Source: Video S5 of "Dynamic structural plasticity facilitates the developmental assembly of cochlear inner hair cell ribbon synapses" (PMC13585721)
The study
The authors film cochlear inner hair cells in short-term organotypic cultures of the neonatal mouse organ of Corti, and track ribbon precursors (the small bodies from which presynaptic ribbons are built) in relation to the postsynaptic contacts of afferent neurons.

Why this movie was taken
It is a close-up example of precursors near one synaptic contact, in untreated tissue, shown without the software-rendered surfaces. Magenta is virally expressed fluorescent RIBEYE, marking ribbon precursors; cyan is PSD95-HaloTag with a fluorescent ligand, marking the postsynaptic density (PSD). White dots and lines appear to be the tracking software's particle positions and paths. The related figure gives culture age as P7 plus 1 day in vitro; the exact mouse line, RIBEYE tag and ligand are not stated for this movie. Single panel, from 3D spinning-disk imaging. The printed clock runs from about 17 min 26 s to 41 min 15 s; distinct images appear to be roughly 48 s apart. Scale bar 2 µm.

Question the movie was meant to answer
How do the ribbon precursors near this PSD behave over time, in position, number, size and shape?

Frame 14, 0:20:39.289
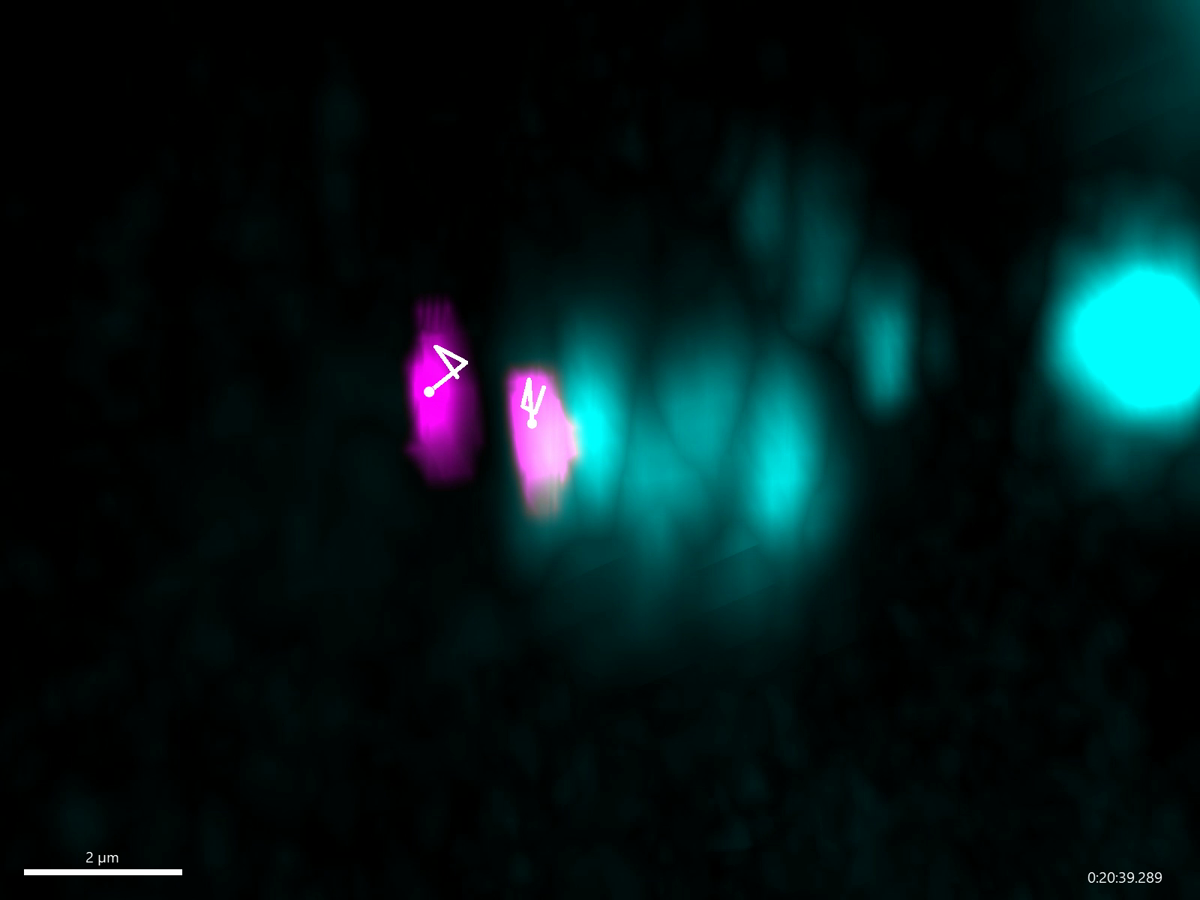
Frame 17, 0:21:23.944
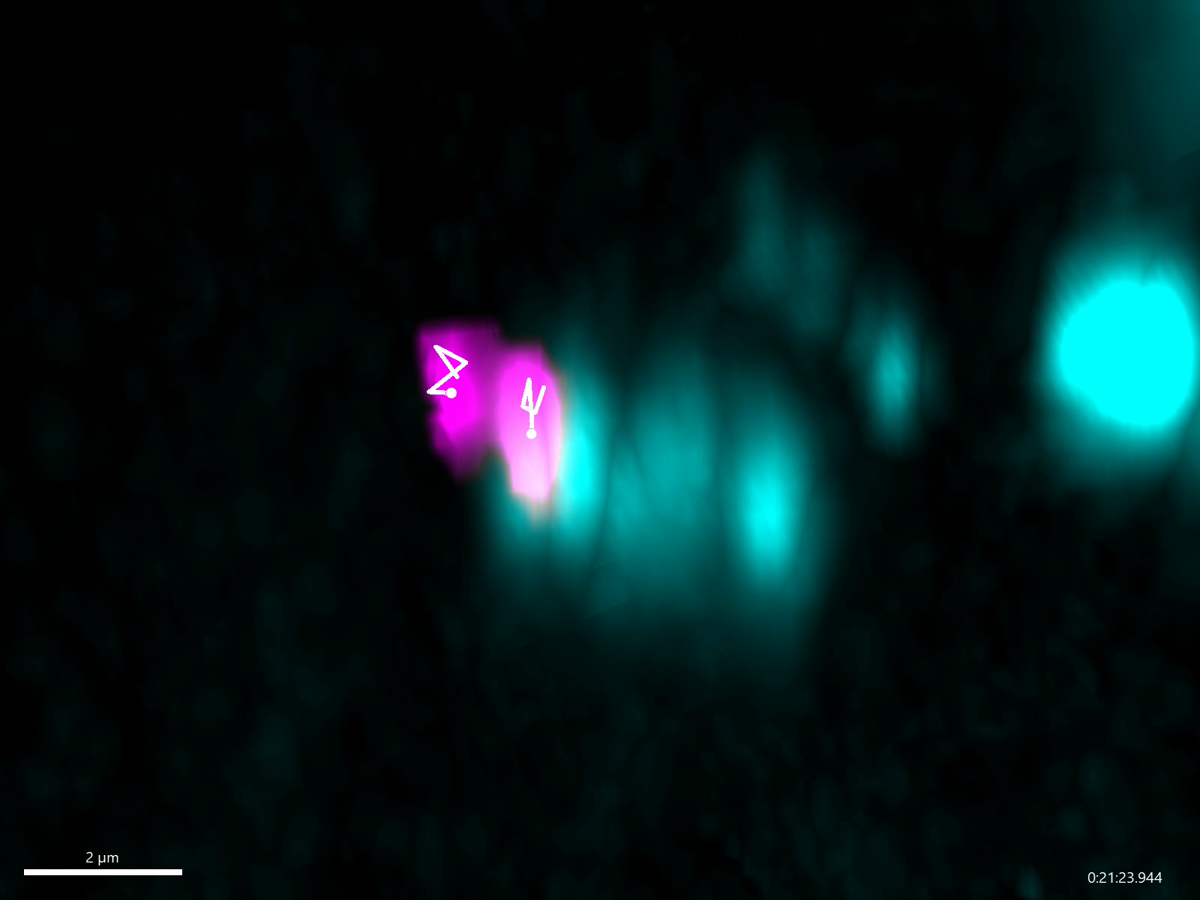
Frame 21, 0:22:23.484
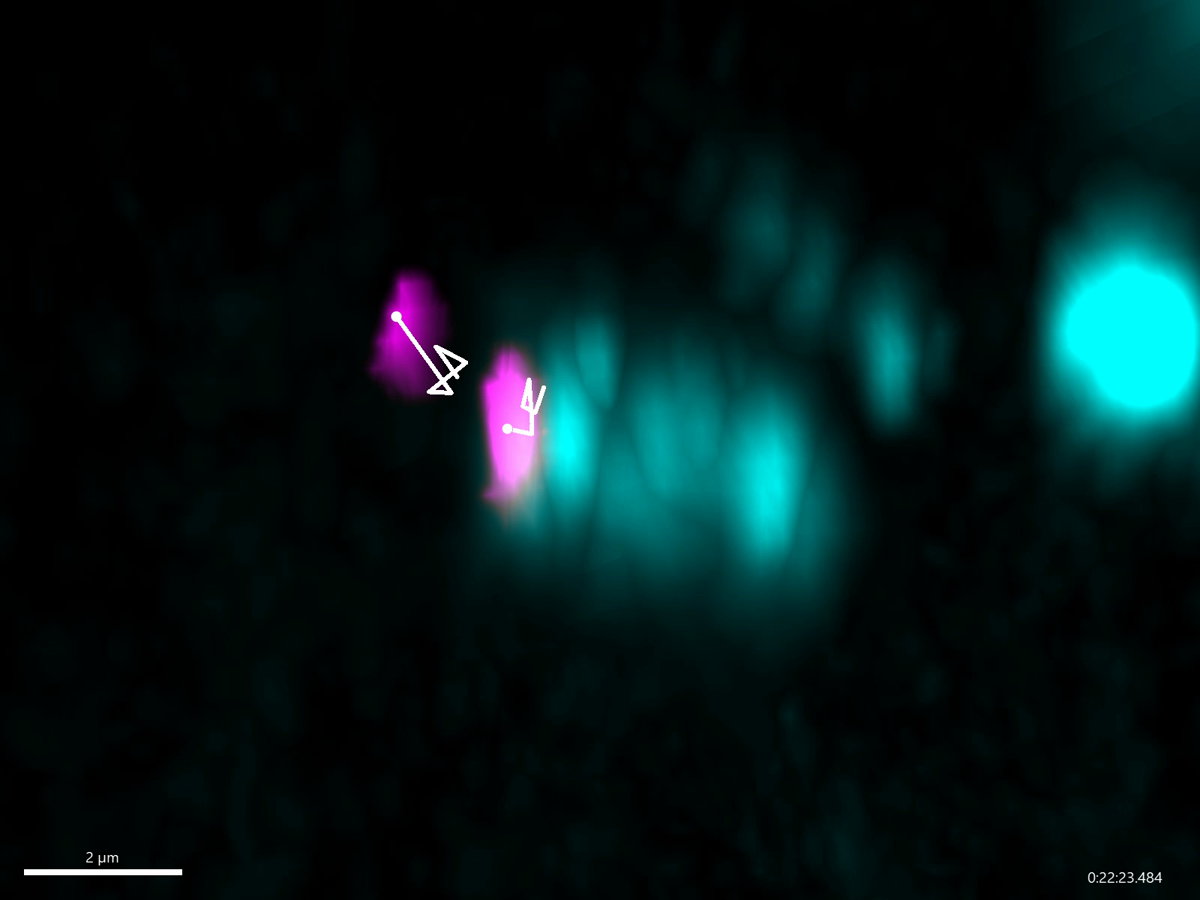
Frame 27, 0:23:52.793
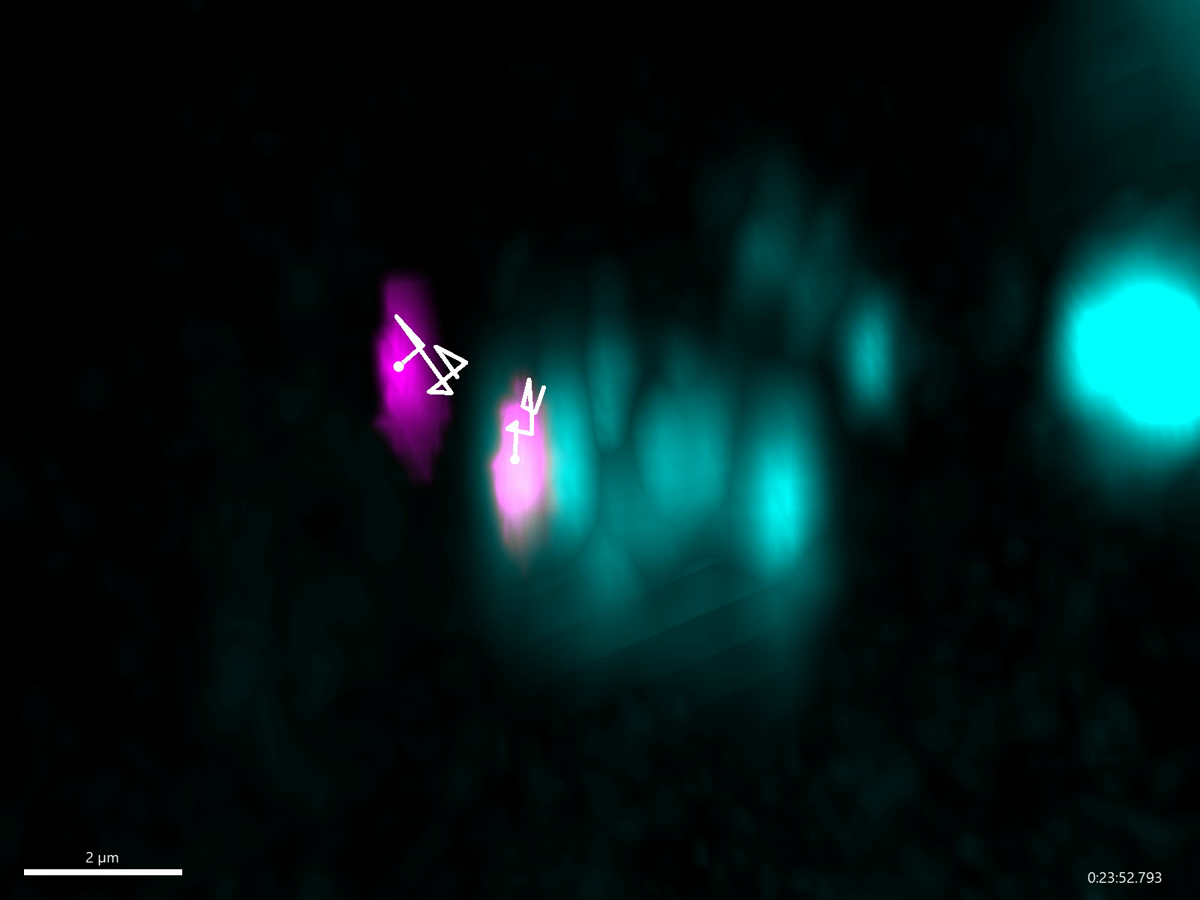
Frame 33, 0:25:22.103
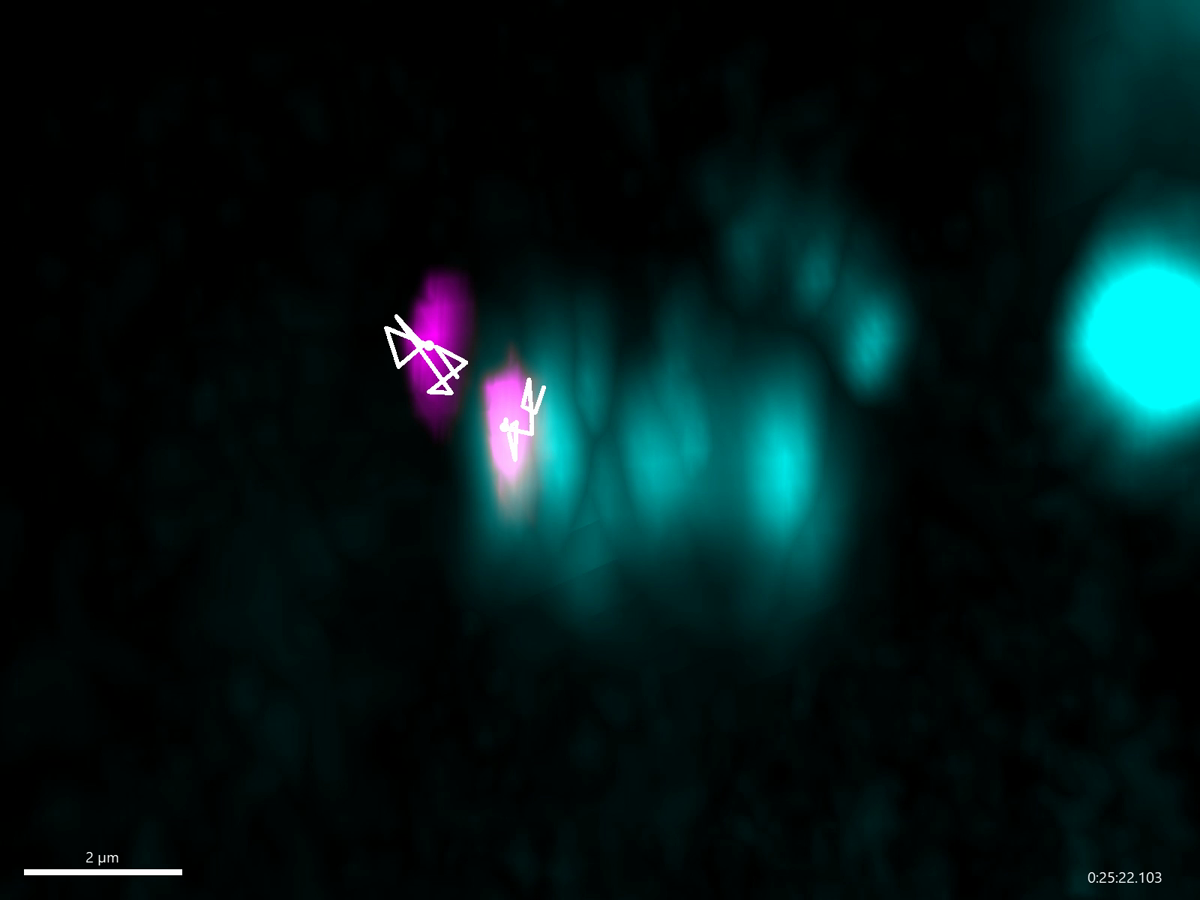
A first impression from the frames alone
Three reversible encounters come before one lasting union. Frames: the RIBEYE signals run together at 19:55, meet with a notch at 21:24, and are joined by a weak bridge at 27:06. Each time two separate bodies are seen again within about one to two images. After the fourth approach (31:04) the tracks converge by 31:49 and one body remains to 41:15. Known: precursors can both fuse and split in hair cells. Inference: contact may not be the limiting step. Fusion may need dwell time, correct alignment, a surface change or an anchored partner. The first merged signal looked nearly as continuous as the fourth but came apart, so proximity in this view does not predict the outcome. Optical overlap without contact remains possible for the early encounters.

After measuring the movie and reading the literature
Ribbon bodies blur together briefly before fusing
In one filmed pair, two ribbon-building bodies at a developing hearing synapse blurred together and separated three times before appearing as one body, but the images cannot show whether the early episodes were real contacts or two close bodies that the microscope could not resolve.

The tests that would decide this finding could not be run: no raw 3D stacks, no exchange assay, and only one union. The paper's Figure 3G, which plots this example, could not be opened. What follows concerns one pair.

Developing inner hair cells build synaptic ribbons from small mobile precursors. Here two of them move beside one postsynaptic contact until they appear as one. The first reader saw three reversible encounters before a lasting union and inferred that contact may not be limiting.

The sequence is in the pixels. Of 18 distinct images up to frame 56, six are joined or bridged and twelve are not. They form three reversible episodes and a fourth that lasts; all 13 later images show one component up to threshold 200. Only one early episode, at 19:55 (frame 11), loses the valley between the bodies. At 21:24 and about 27:06 two bodies with overlapping edges remain.

Contact is not shown. Bodies are about 0.6-1.0 µm wide on screen, and tracker spacing at the early joins is 0.84-1.34 µm. Four of the five brightest images are joined, although a bridge itself adds signal. Several measurements go against simple optical overlap: frame 11 has no valley at a spacing within body width; frames 14 and 49 are separate while 40 and 53, at almost the same spacing, are bridged; frames 24 and 37 are bright but separate. Video S4 draws two outlines during early joins, but its surfaces use seeded splitting and its tracks are manually edited, so this is weak evidence. S4 also shows continuous, two-lobed signal at 16:38, before this movie begins.

Similar flicker appears in both other multi-body movies opened: S9, where counts depend on threshold, and S10, judged by eye, where two peaks persist while the bridge comes and goes before union. The single-body control S7 stays one component in all but 1 of 59 sampled frames.

The closest spacing measured, 0.72 µm, is at the lasting approach, so the claim that proximity does not predict outcome is weakened; one union tests nothing about dwell time, alignment or anchoring.

The paper captions the movie as fusion, reports consecutive fission and re-fusion in synaptic tracks, and warns of missed transient events. The nearest earlier paper already asked whether fusions are transient, reversible interactions. What remains new is one pair's timed sequence. Best reading: close, mobile bodies with mainly optical overlap, then probable union; reversible contact is possible but untested.

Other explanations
1. Real reversible contact or tethering in at least one early episode (about 28%). For: no valley at frame 11; earlier work left open that 'fusions' may be transient, reversible interactions. Against: valley kept in 2 of 3 episodes; no exchange test.
2. Full fusion then fission at 19:55, or fission just after 16:38 (about 9%). For: continuous signal at frame 11 and in S4 frame 1; paper reports consecutive fission and re-fusion. Against: two-lobed shape; authors track two bodies from 17:26, though that is curated.
3. Pure brightness or display artefact without change in spacing (about 3%). Against: dot spacing itself ranges from 2.01 to 0.72 µm.
The final body could also be two apposed, unresolved bodies.
Reader's claim that proximity does not predict outcome: overlap alone did not (1.00 at frame 11, 0.99 at frame 56), but the one lasting union followed the smallest of the measured spacings. With n = 1 union this is no test either way.

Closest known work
Nearest: PMC11042220 (opened in passages): mouse inner hair cell precursors with frequent fusion and fission; states it is unclear whether 'fusions' mix material or are transient, reversible interactions. Same cells and same question. Left as new: only one pair's timed sequence of 3 reversible overlaps before a lasting one.
PMC13585721 (source, opened in passages): consecutive fission and re-fusion in synaptic tracks; no discussion of this pair's early joins in what I read.
PMC12286606 (opened in passages): zebrafish precursors fuse on microtubules; fusion scored only if bodies stay unresolved to the end or at least 5 min, which excludes brief overlaps; divisions not prevalent.
PMC5547071 (not opened; abstract): RIBEYE exchanges within a ribbon in about 1 minute, between ribbons over hours.

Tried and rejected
Duplicate frames identified. Automatic disk detection of tracker dots failed inside the dense track; only readable dots were used, and right-hand dots in later images are less certain. Automatic body seeds after frame 56 were unreliable and discarded. Brightness alone was rejected as the cause: frames 24 and 37 are bright yet separate, 53 is dim yet bridged. Spacing alone was also rejected: 1.34-1.45 µm gives both outcomes. S9 counts depend on threshold and include small fragments. Searches found only the general literature above; one on barriers to coalescence gave nothing relevant. Figure 3 could not be opened.

